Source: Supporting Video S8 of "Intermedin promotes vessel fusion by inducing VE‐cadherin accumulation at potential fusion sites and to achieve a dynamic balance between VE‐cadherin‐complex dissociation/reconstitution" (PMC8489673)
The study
The authors ask how the peptide IMD affects the joining of blood vessels, and how the endothelial junction protein VE-cadherin (VEC) is handled inside human umbilical vein endothelial cells (HUVECs), including the part played by the small GTPases Rab4 and Rab11.

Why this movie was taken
It belongs to a set comparing wild-type, constitutively active and dominant-negative Rabs. From the caption number and text, this one should be living HUVECs co-transfected with lentiviruses for mCherry-VEC (red) and eGFP-Rab11 S25N, the GDP-bound dominant-negative form (green); yellow is red/green overlap. The file carries no construct label and its file number does not match the caption number, so the construct is unsure; whether IMD was added is not stated. Single panel, inverted confocal microscope, one image every 15 s; the methods give 30-60 min of recording. An arrow labelled "start at 0'0"" marks one small spot in the first frame. No scale bar is visible.

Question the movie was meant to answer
How do VEC and Rab11 signals lie relative to each other, and how, if at all, do the vesicles move over time with this form of Rab11?

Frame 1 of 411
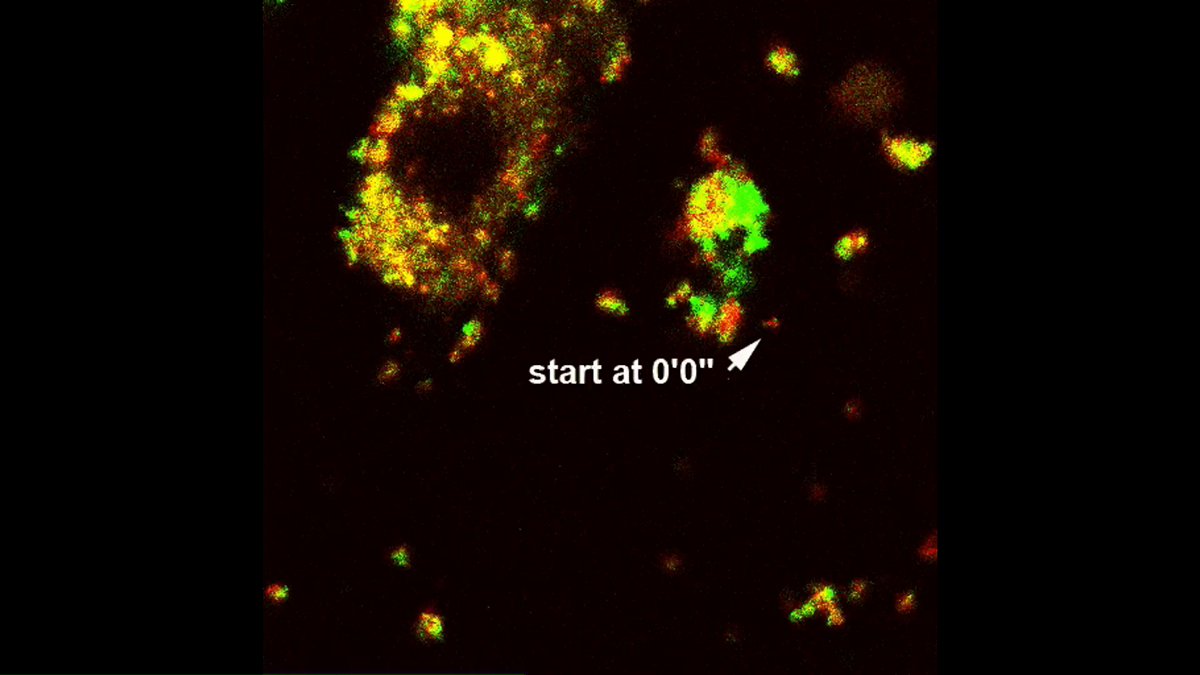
VE-cadherin (VEC) holds endothelial cells together at their junctions, and cells constantly internalise it and either return it to the surface or send it to lysosomes. In many cell types, GTP-bound Rab11 sits on perinuclear recycling endosomes and recruits effectors, including myosin V through FIP2, that carry cargo outward. The S25N mutant, if that is the construct here, stays GDP-bound, ties up exchange factors and usually slows this route, so the test is whether VEC still shares compartments with Rab11 and whether those compartments still travel.

At the start, one HUVEC holds most of its VEC inside, in crowded compartments around a signal-free oval that is almost certainly the nucleus. VEC and Rab11 overlap most strongly in clumps on one side of it, as a pericentriolar recycling or Golgi-associated pool would, and no continuous VEC junction is visible in this plane. Nearby, a compact mass carries intense Rab11 with VEC only partly overlapping; it could be clustered endosomes, or a rounded cell or fragment. Many scattered puncta carry both proteins side by side, suggesting separate domains or docked vesicles, though a channel offset could mimic this. The arrowed vesicle beside the mass is small and mostly VEC, with little Rab11. One frame cannot show movement.

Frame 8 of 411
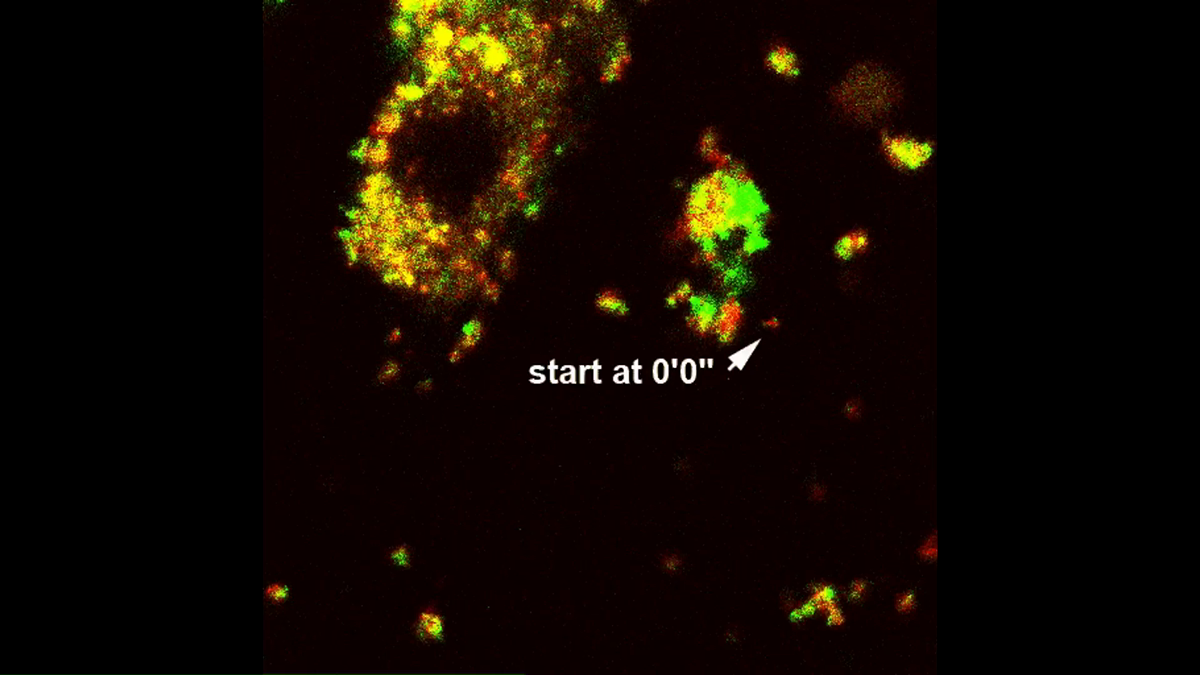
The cell has not been given any time to act here: VEC and Rab11 keep exactly the same arrangement in the perinuclear pool, the compact mass and every scattered punctum, and even the grainy detector noise, which should differ between separate confocal scans, looks unchanged. This is almost certainly the first scan held on screen while the arrow label blinks, still at 0'0". The stillness of the arrowed VEC vesicle therefore cannot be read as a block in Rab11-dependent transport, and it says nothing yet about whether the puncta are tethered, docked or free to move.

The repeat also cannot show whether the side-by-side VEC and Rab11 signals are stable domains of one endosome. That needs a new scan, in which a shared compartment should carry both signals along together, while merely neighbouring vesicles could separate.

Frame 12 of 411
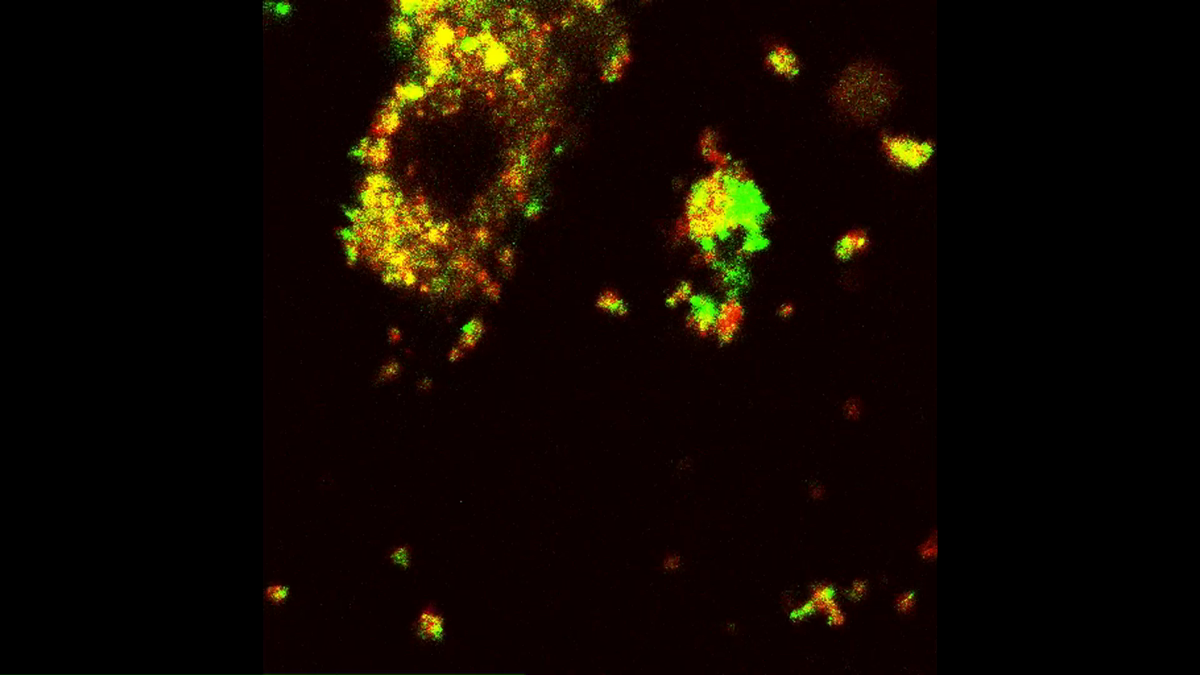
The small VEC vesicle has left its place beside the compact mass and now lies farther out, while the mass, the perinuclear pool and nearly all the other puncta hold position, so drift of the cell or stage cannot explain the shift. The detector noise has changed too, so this is a new scan. If the nucleus is about 10-15 µm wide, the step is roughly 2-3 µm in one 15 s interval, or 0.1-0.2 µm/s, slow for continuous microtubule transport but possible for a run with pauses, actin-based movement or chance diffusion. One step cannot separate these, and it assumes this is the same vesicle. It now shows more Rab11 beside VEC, probably from better focus rather than recruitment, which weakens my "mostly VEC" reading.

A second body moves in the same interval: a Rab11-bright structure with little VEC, only a trace at the upper border before, slides into the field by about 1-2 µm. The stationary puncta keep their paired signals across two scans, which favours shared or docked compartments. If this is S25N, not everything carrying Rab11 is immobile.

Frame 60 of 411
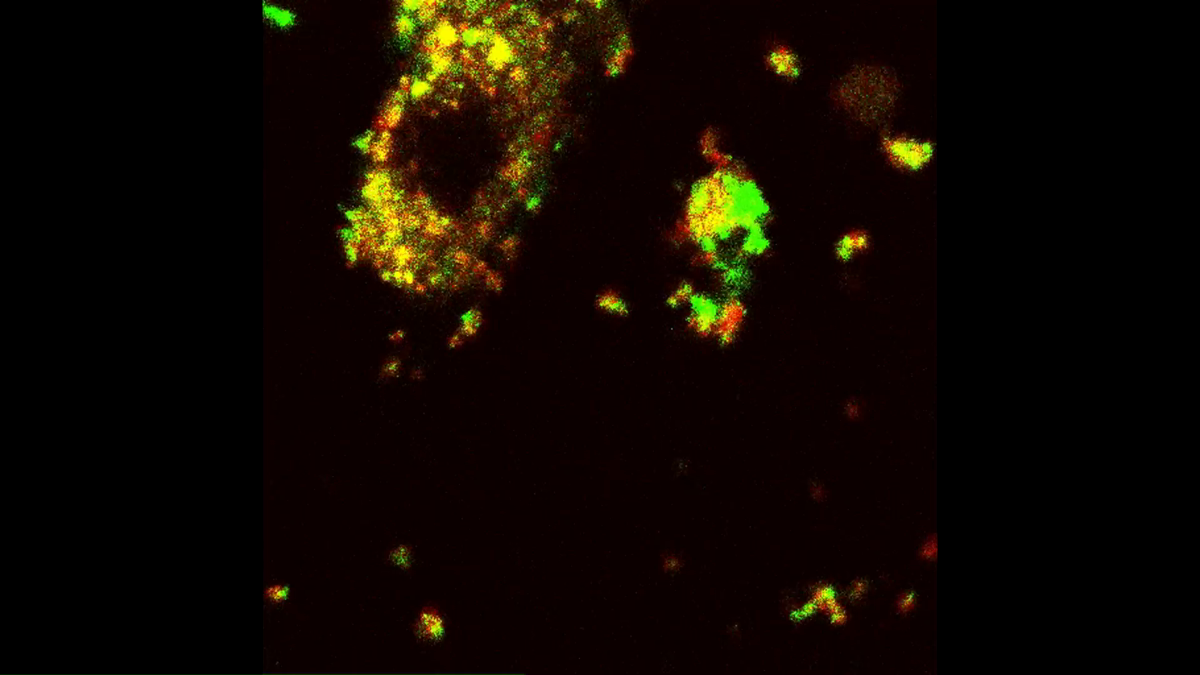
The small VEC- and Rab11-bearing vesicle wanders rather than being carried outward. It pauses, jumps another 2 µm or so away from the compact mass, then turns back while fading, and is undetectable from about 2 min, well before this frame. It probably left the focal plane, or docked with the mass; bleaching is unlikely because other VEC signals fall by only a few per cent meanwhile. No fusion is visible. A reversing path fits loosely tethered diffusion or short alternating motor runs better than sustained export. The Rab11-bright body at the upper border slid in for about a minute, slowing as it came, then halted.

The cell has also begun to move as a whole. The nucleus, its flanking clumps and the VEC/Rab11 doublet below all shift the same way, the doublet by about 1-1.5 µm and the nucleus by about half a micrometre, while the mass and distant puncta hold still. That fits slow creeping of the cell body with its rear following, not vesicle transport.

Distant paired puncta keep their orientation, which suggests anchored endosomes or debris on the glass; Rab11 lies on different sides of VEC in different puncta, so a uniform channel offset cannot explain the pairing.

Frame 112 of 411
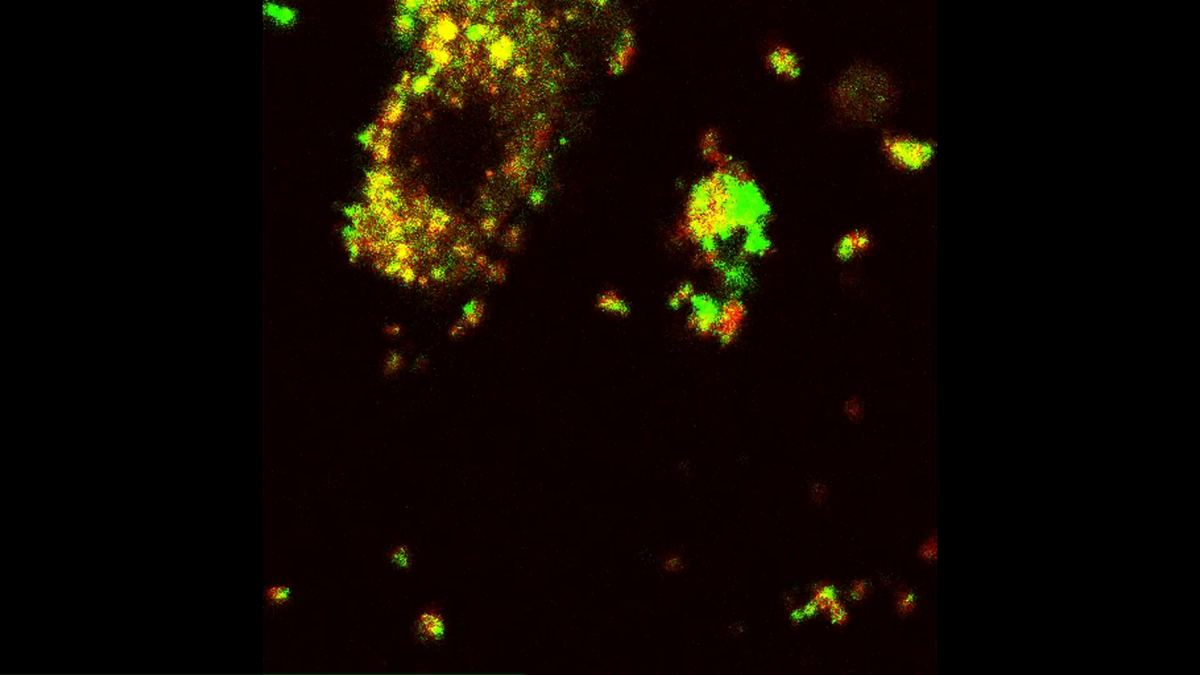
The cell body keeps creeping slowly as a unit, with its lower side catching up, rather than sending individual vesicles outward. The lower edge of the perinuclear VEC/Rab11 pool advances toward the nucleus by a little under 1 µm and the doublet just beyond it by slightly more than 1 µm, using the same assumed nuclear width. The nucleus and the clumps beyond it move the same way but less, so the cell is both translating and shortening slightly. Stage drift is ruled out because the compact mass and distant puncta hold still. Gradual actomyosin contraction and retraction of a trailing edge are likely causes, but neither is labelled.

The elongated VEC/Rab11 doublet below the cell keeps its internal arrangement as it moves, which supports one compartment or firmly joined neighbours. Because only the nearby puncta follow the cell, I should weaken my reading of the distant ones as anchored endosomes: they may be other cells' remnants or material stuck to the glass, and their stillness is poor evidence for a Rab11 block. Within the pool, compartments rearrange only locally, with no visible directed export.

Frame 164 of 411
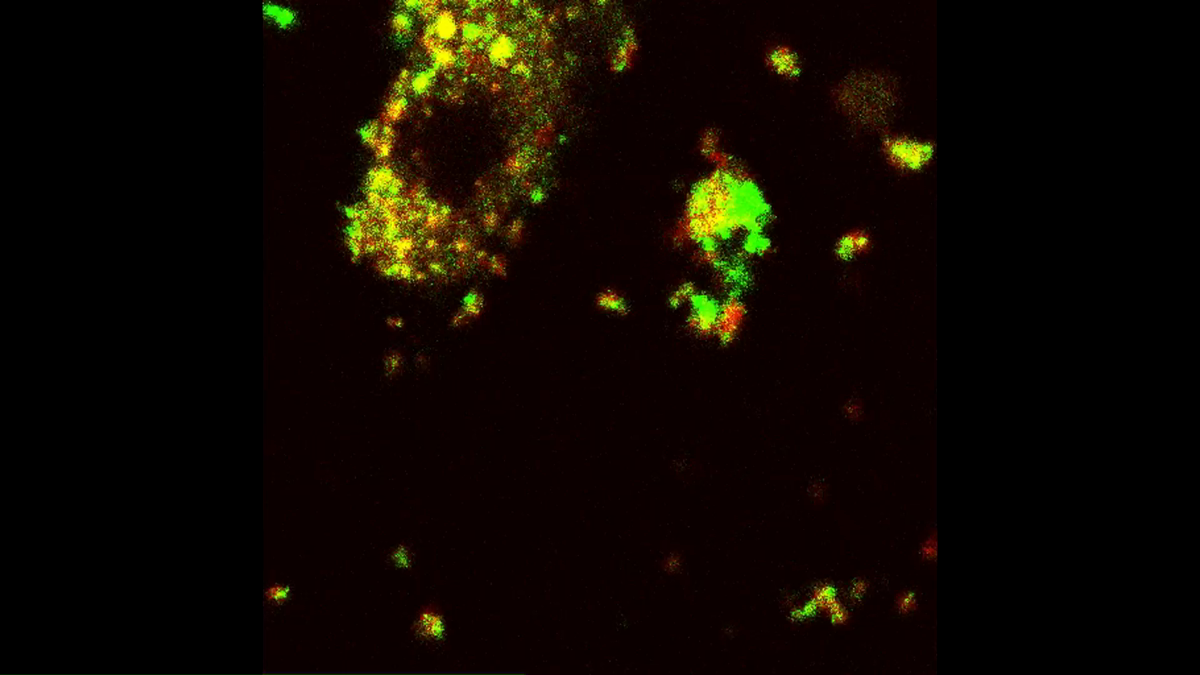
The cell goes on creeping and drawing in its lower side. The VEC/Rab11 doublet and the small punctum beside it both creep about 1 µm in parallel, while the lower edge of the pool and the nucleus itself move the same way by only about half as much, so the gap behind the cell keeps closing. Over about 3 min this is some 5-6 nm/s, roughly a hundred times slower than a typical motor-driven endosome run, so these compartments are more likely riding on shrinking cytoplasm or a retracting cell margin than being carried as cargo. A slightly more distant punctum that moved with them earlier does not follow now, so the pull does not reach every compartment evenly.

The doublet keeps Rab11 at the nuclear end and mixed signal in its tail, so its parts remain joined. Inside the pool, VEC and Rab11 still overlap and compartments only reshuffle locally; none visibly leaves. That fits poor outward recycling under S25N, but fast vesicles could be missed at 15 s sampling.

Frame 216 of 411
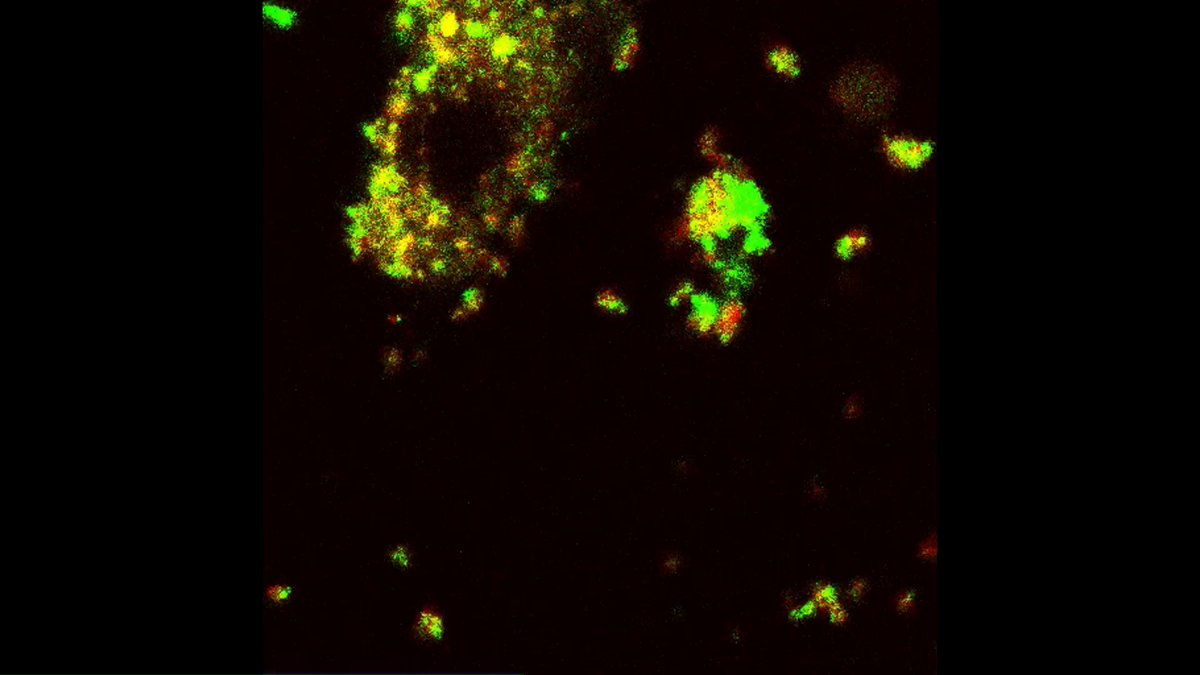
The cell's drawing-in slows to about half its earlier pace, but it does not stop. Measured against the compact mass and remote puncta, which barely move, the VEC/Rab11 doublet below the nucleus and its neighbouring puncta still creep about half a micrometre toward it. The nucleus and the clumps on its flank now shift partly sideways, by about 0.5-0.7 µm, so the cell body is still creeping and reshaping rather than relaxing into an anchored position.

Within the pool, the larger clumps remain recognisable and still carry both proteins, with only local jostling and no visible outward departure. Retention of VEC in compartments that cannot recruit Rab11 effectors would look like this. But a stressed or light-damaged cell could also lose vesicle movement, and this movie cannot separate that from a specific Rab11 S25N effect.

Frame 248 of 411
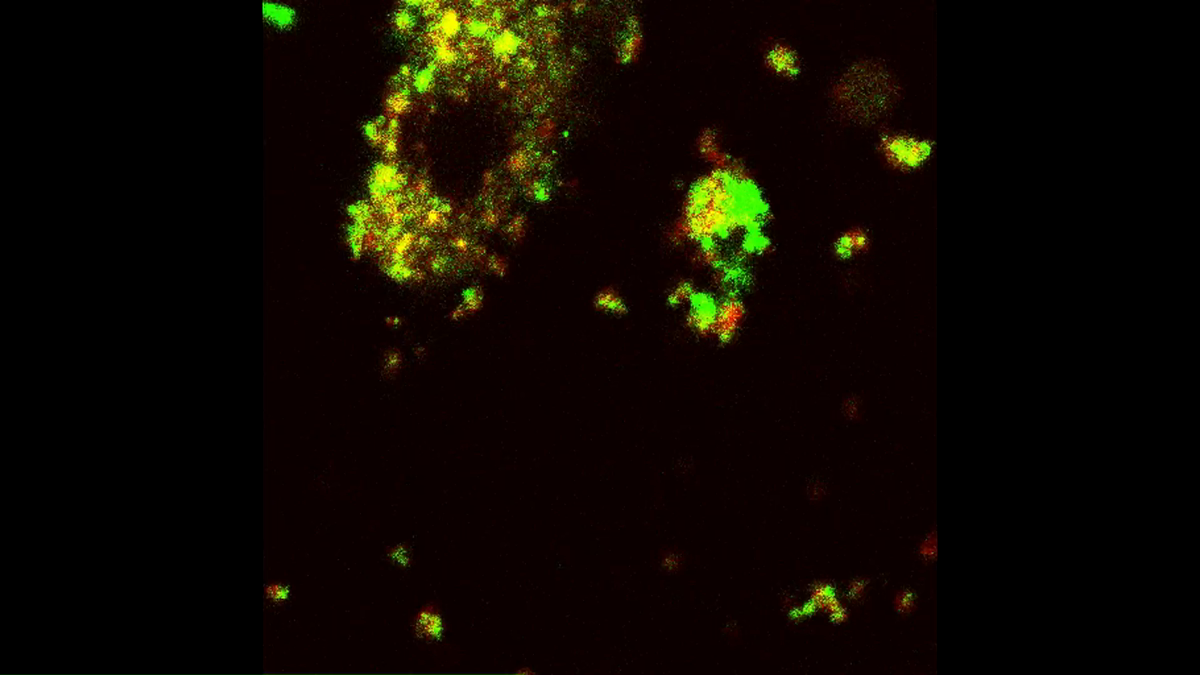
The cell keeps its VEC inside and mostly in place: the perinuclear pool still carries VEC and Rab11 together, its larger clumps keep their order along the nuclear edge, and smaller compartments only sharpen, blur or jostle. The doublet below the nucleus has now stopped approaching it and the nucleus barely shifts, so the creeping has paused for these two minutes. This fits VEC held in compartments that Rab11 cannot send outward, though a generally quiet or light-stressed cell would look the same.

One exception is the elongated VEC/Rab11 compartment at the cell's upper flank, which creeps gradually along the cell and away from the nucleus by somewhat under 1 µm on my assumed scale. The compact mass and remote puncta do not follow, so this is not stage drift. Its slow, steady pace suggests that it rides on shifting cytoplasm or a moving cell margin rather than making a motor-driven run, so outward displacement alone is not evidence of recycling.

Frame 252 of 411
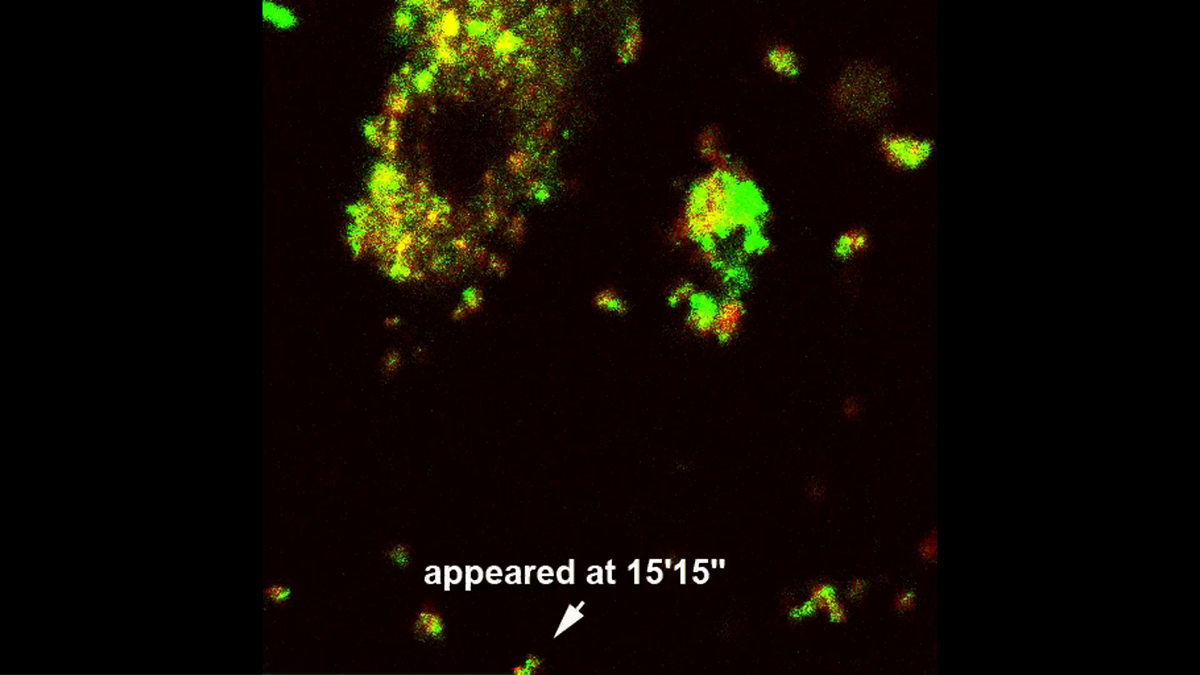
A compartment carrying both VEC and Rab11 is moving into view from beyond the field, so a few bodies remain mobile while most stay parked. "Appeared" here means it arrived, not that it formed, because a faint, mostly VEC trace already showed at the border in the previous view. Rab11 fills much of the advancing end, with mixed signal behind. Neighbouring puncta hold still, so the stage did not carry it.

The printed 15'15" matches 61 steps of 15 s since the start, so each scan fills four frames apart from those held for labels, and this is a single step. The visible edge advances by perhaps 1.5-2.5 µm on my assumed nuclear scale, or 0.1-0.2 µm/s, which could be a short motor run, cytoplasmic movement, or a drifting fragment. Its parent cell is not visible, so inward and outward transport cannot be told apart.

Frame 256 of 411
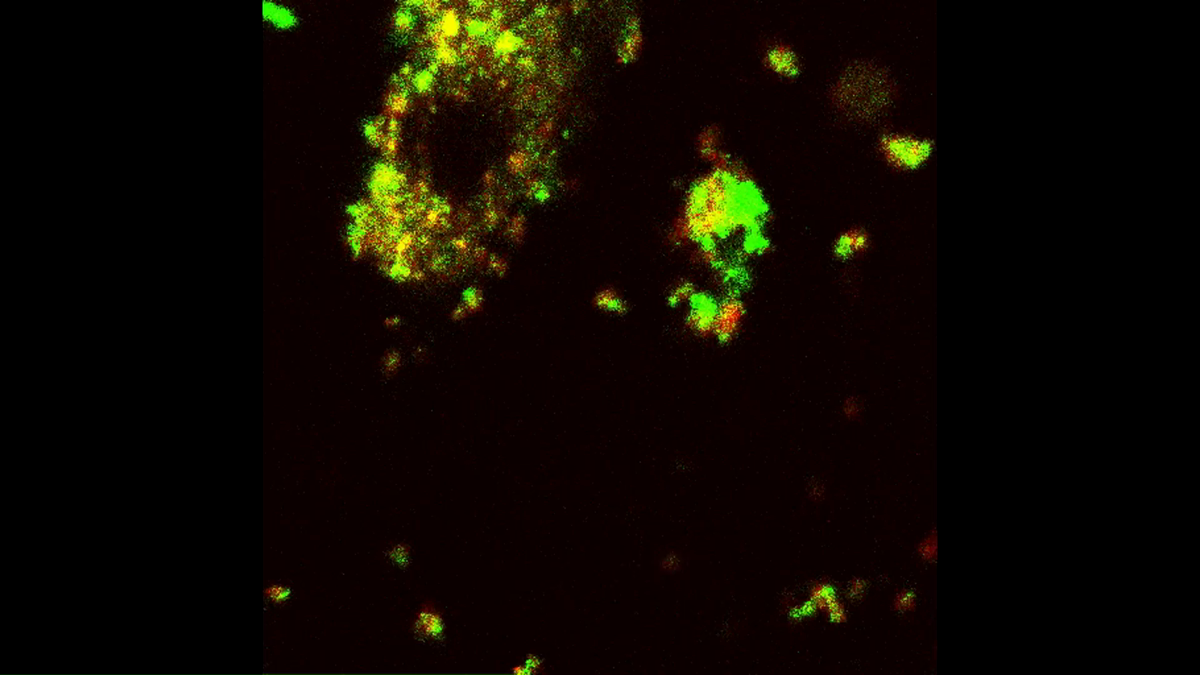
Neither the cell nor the arriving compartment has been given time to act: this is the 15'15" scan held on screen while the label blinks off, since even the scattered detector noise repeats. The Rab11-rich tip sits at the border with the same shape and the same mixed VEC/Rab11 signal behind it, so its stillness is not a pause, docking or loss of motor drive. The perinuclear pool and parked doublet likewise offer no new evidence for a Rab11 block.

The faint VEC/Rab11 punctum in the open area between the cell and the border is not an arrival either, because the lettering covered its position and a trace of it showed at the edge of the text.

The compartment's rate of 0.1-0.2 µm/s still rests on one step whose rear half lay outside the field. The next new scan must show whether it continues inward, reverses or stops.

